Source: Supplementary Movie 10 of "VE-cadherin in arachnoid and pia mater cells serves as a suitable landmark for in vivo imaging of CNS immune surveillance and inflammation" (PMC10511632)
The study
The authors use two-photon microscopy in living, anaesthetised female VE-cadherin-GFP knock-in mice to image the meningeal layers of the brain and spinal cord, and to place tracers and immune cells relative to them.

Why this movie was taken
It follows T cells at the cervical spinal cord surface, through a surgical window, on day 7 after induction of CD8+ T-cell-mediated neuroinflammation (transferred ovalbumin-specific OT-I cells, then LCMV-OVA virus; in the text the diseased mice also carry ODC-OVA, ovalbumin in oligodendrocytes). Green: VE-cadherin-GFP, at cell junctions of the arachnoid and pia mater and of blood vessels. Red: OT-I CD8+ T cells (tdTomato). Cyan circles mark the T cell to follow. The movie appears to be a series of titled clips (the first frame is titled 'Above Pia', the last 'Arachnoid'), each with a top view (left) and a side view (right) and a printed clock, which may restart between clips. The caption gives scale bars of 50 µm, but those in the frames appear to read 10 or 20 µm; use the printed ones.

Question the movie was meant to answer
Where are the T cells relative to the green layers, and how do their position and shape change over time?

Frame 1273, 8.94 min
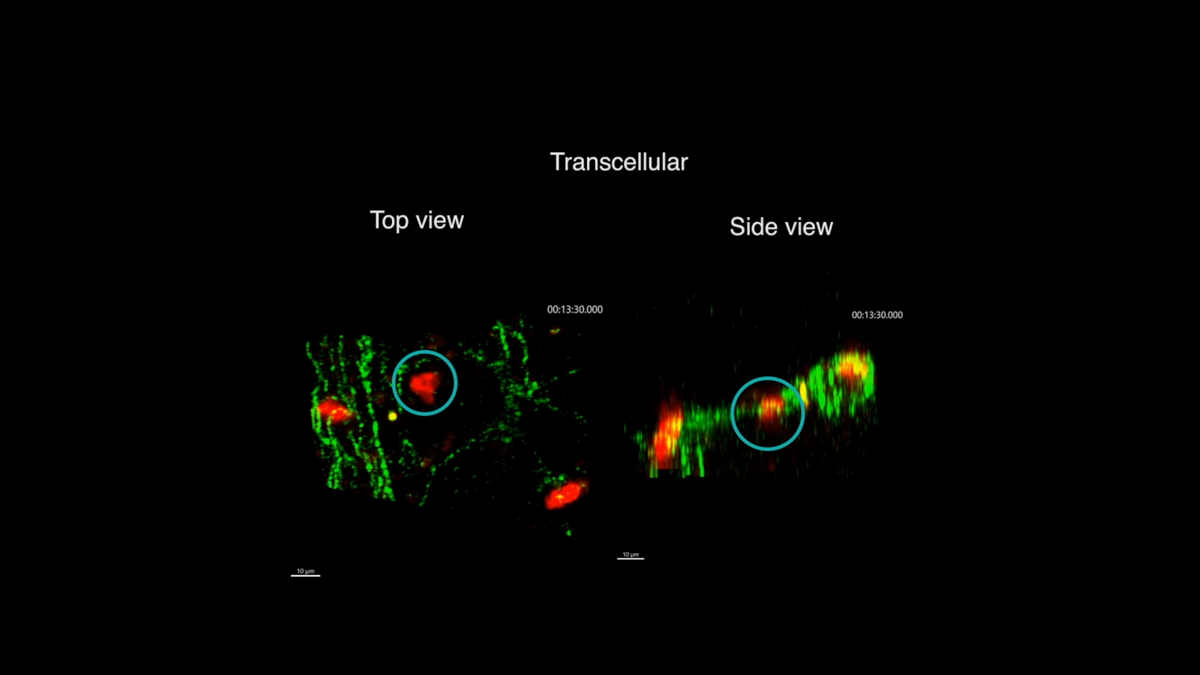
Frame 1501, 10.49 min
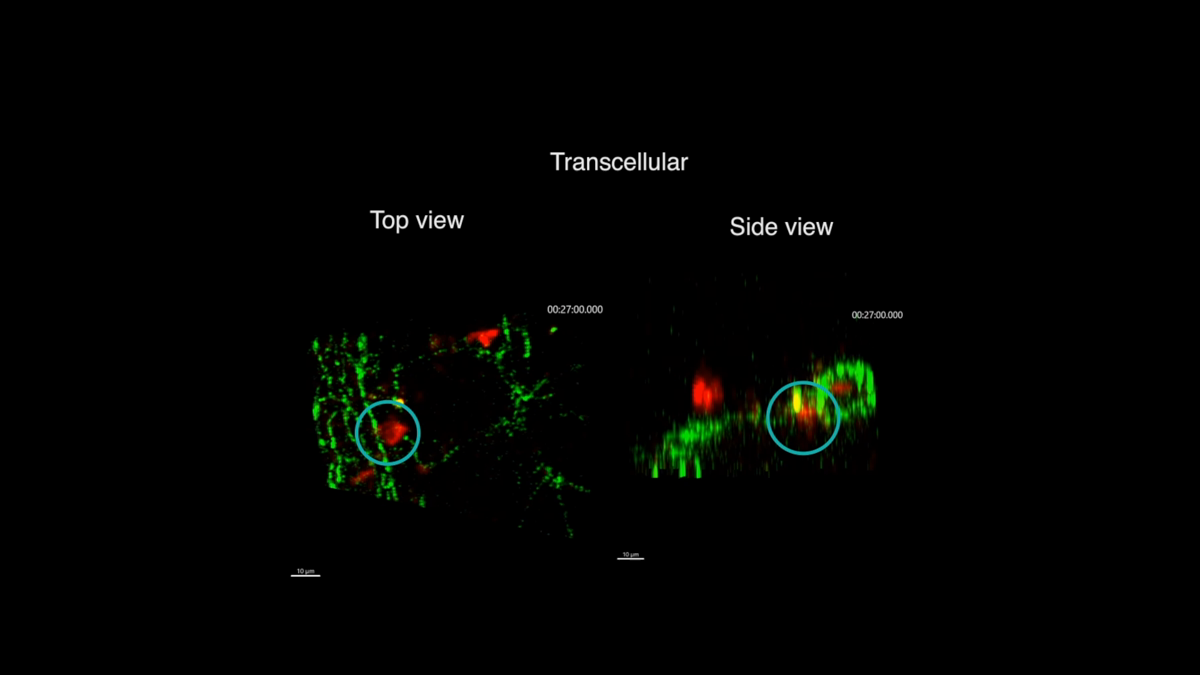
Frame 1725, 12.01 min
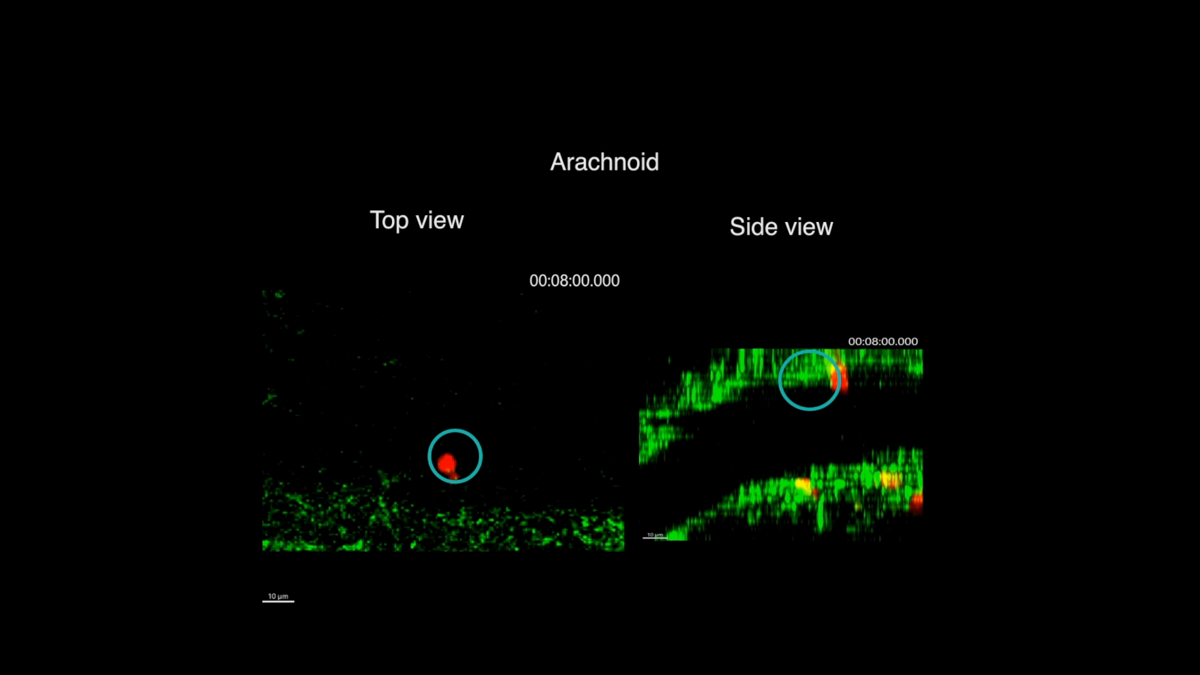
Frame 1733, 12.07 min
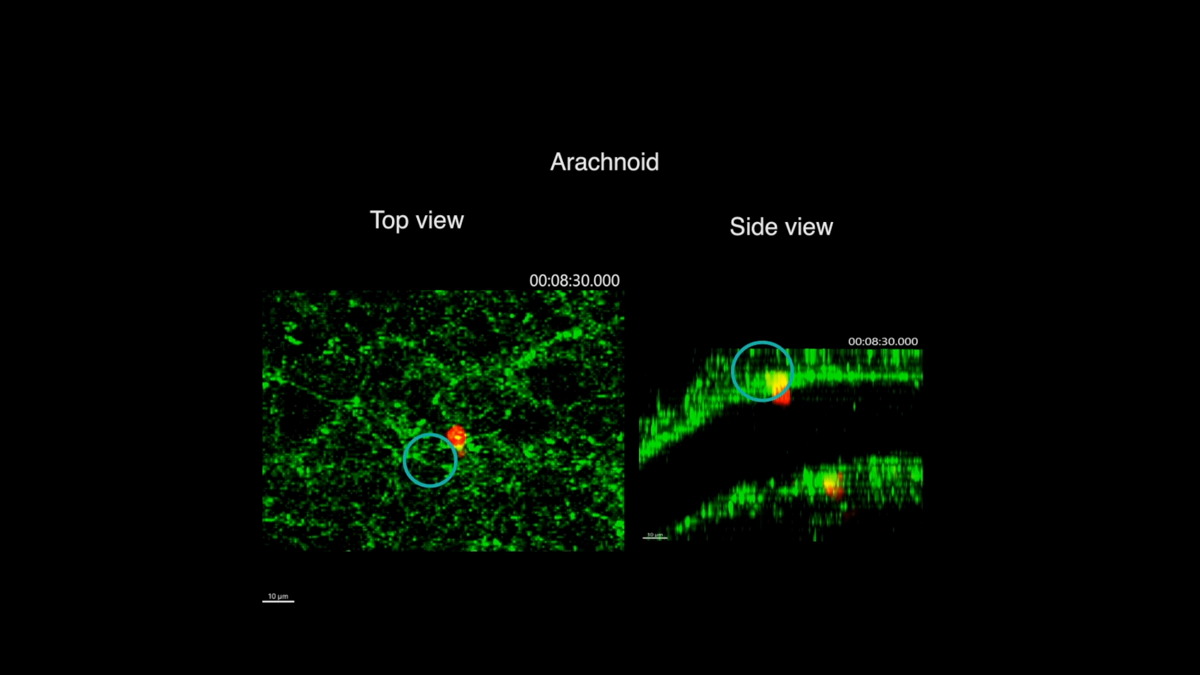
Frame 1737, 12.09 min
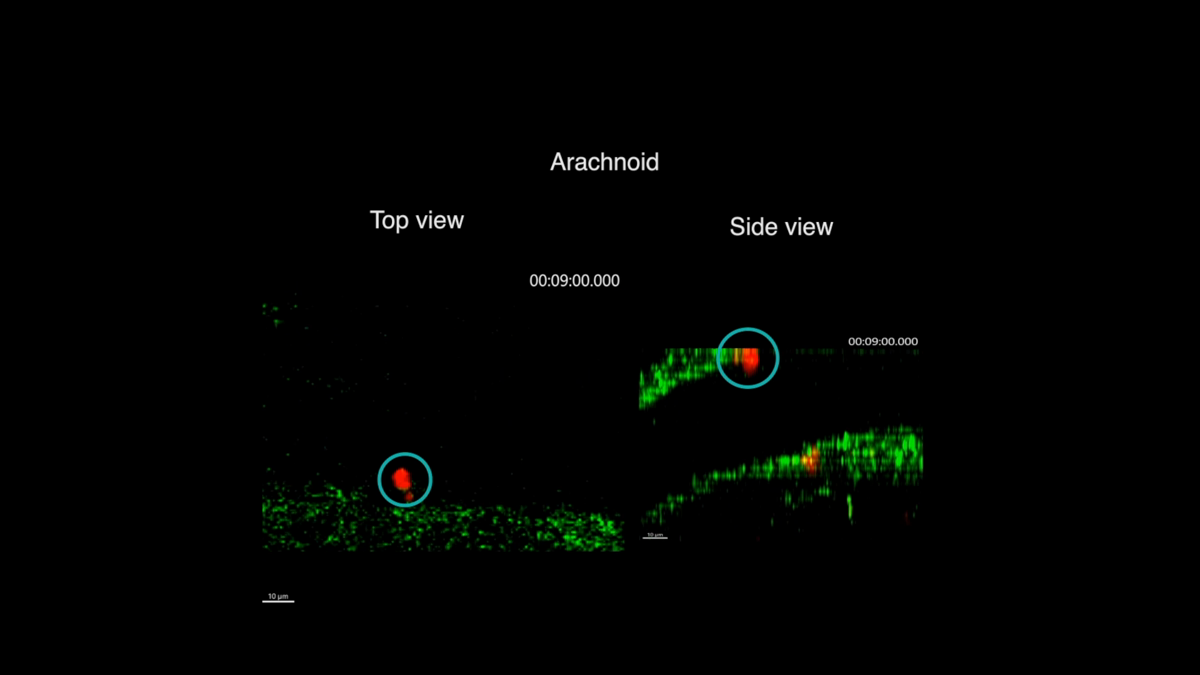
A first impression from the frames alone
A compact T cell stays suspended above the pia, and rises, with no labelled support. In side view a compact T cell is centred roughly 10 µm above the VE-cadherin layer at 27 min and appears higher, perhaps 15 µm, at 29.5 min, with dark space beneath it. It follows streaked signal at a similar height. A free cell in fluid should leave or blur, so inference favours attachment to something unlabelled: an arachnoid trabecula, matrix fibre, another immune cell or a vessel outside the section. T cells may therefore use scaffolds spanning the subarachnoid space as well as the two membranes.

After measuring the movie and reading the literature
A T cell seen on and off the pia
A T cell said to hang above the spinal cord's inner membrane reaches that membrane, in projection, in 3 of 9 half-minute frames and lies above it in the other 6, but it sits at the cut edge of the displayed region in most frames, so the movie cannot show what, if anything, holds it up.

The first reader saw a compact T cell hanging above the pia near the end of the Transcellular clip, rising, and inferred a hidden scaffold. I checked all nine half-minute time points from 25.5 to 29.5 min. This is one site in one clip.

What cannot be tested comes first. Attachment needs the uncropped stack and the collagen channel. Movie 9, the only other movie opened, has no side view.

The two quoted heights are right: about 11 µm at 27.0 and 16 µm at 29.5 min above the green band. The steady picture between them is not. The red reaches the green band in 3 of 9 time points, 2 of 9 at every threshold, and is above it in 6 of 9. Its height falls before it jumps.

The display itself limits both readings. In 7 of 9 time points the cell begins within about 2 µm of the edge of the cropped region, so part of it may be missing. The two time points clear of the edge, 26.0 and 29.5 min, both show it detached, by 6-8 µm. Detachment is therefore real at least twice. Contact, seen only in projection, is probable at other times.

Several measurements went against my own first reading of one cell rocking in the fluid. At 24.5 min it is nearly gone, so identity across that point is open. The sideways shift inside a stack had been compared unequally; in a matched test 0 of 9 time points exceed the largest shift among 107 settled-cell detections, though 2 of 9 exceed their 90th percentile. Rocking is thus not shown.

Drifting cells do occur: at 29:00 in the Above Pia clip, spots lie 20-40 µm above the pia at one time point only. That keeps alive the possibility that several cells pass the site. Red near one spot at every time point from 25.0 to 29.0 min favours one cell, sometimes on the pia and sometimes lifted (about 40%), over different cells (25%) or a hidden scaffold (20%). None is excluded.

The source figure for this experiment does not show this cell, and the supplementary scheme shows only GFP-lined trabeculae. The Discussion already cites SAS T cells moving along collagen fibres, being flushed and reattaching; a review agrees. Little is left as new beyond a single ambiguous example in CD8+ T cells, so the score is low.

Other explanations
1. Different cells passing through the same place, about 25%. FOR: near absence at 24.5 min; two blocks at 27.5; abrupt changes of area (256 to 1350 px); drifting cells seen at 29:00 in another clip. AGAINST: red present near one spot at all points from 25.0 to 29.0 min.

2. Unlabelled scaffold, as the first reader proposed, about 20%. FOR: clear detachment at 26.0 and 29.5 min; trabeculae exist in the spinal SAS and earlier work saw T cells follow collagen fibres. AGAINST: pial contact in 3 of 9; trabeculae here are said to be GFP-ensheathed and none is visible, though one beyond the crop edge would not show. Not excluded.

3. Mostly crop, projection or compression effect, about 10%. FOR: 7 of 9 at the crop edge; corrupted neighbouring frames. AGAINST: 29.5 min is whole, clear of the edge and detached.

4. Vessel with undetected junctions, about 5%. AGAINST: vessels here are strongly green. A vessel beyond the crop edge is untested.

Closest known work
PMC10511632 (source, opened): nearest. It already states, citing earlier rat work, that SAS T cells move along collagen fibres, are flushed by CSF and can reattach. 

PMC5116921 (review, opened): says less adherent effector T cells are flushed from the leptomeningeal collagen network by CSF, citing Schläger et al. 2016, Nature; the original was not opened. Same: scaffold use, and detachment and adhesion in the leptomeninges. Differs: EAE T cells there, OT-I CD8+ T cells and a labelled pia here. 

What is left as new: only one site where a CD8+ T cell is on the pia at some half-minutes and off it at others, cause untested. 

PMC10151683 and PMC5387098, opened in part: no matching passage found.

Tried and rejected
My own earlier claim that the cell shifts within a stack more than settled cells do: rejected for the window after a matched test, 0 of 9. My claim of about seven minutes at one spot: rejected, because the cell is nearly absent at 24.5 min. My use of thin blocks as a sign of motion: dropped, because the crop edge may cut the cell. Viewing tilt as the whole cause of height: not enough. Locating the crop in Movie 9 by template matching: no trustworthy match, 0.57 against 0.54. The automatic detached-cell search also flagged settled cells, so it was not used for counts. A crop of the printed clocks missed most digits.

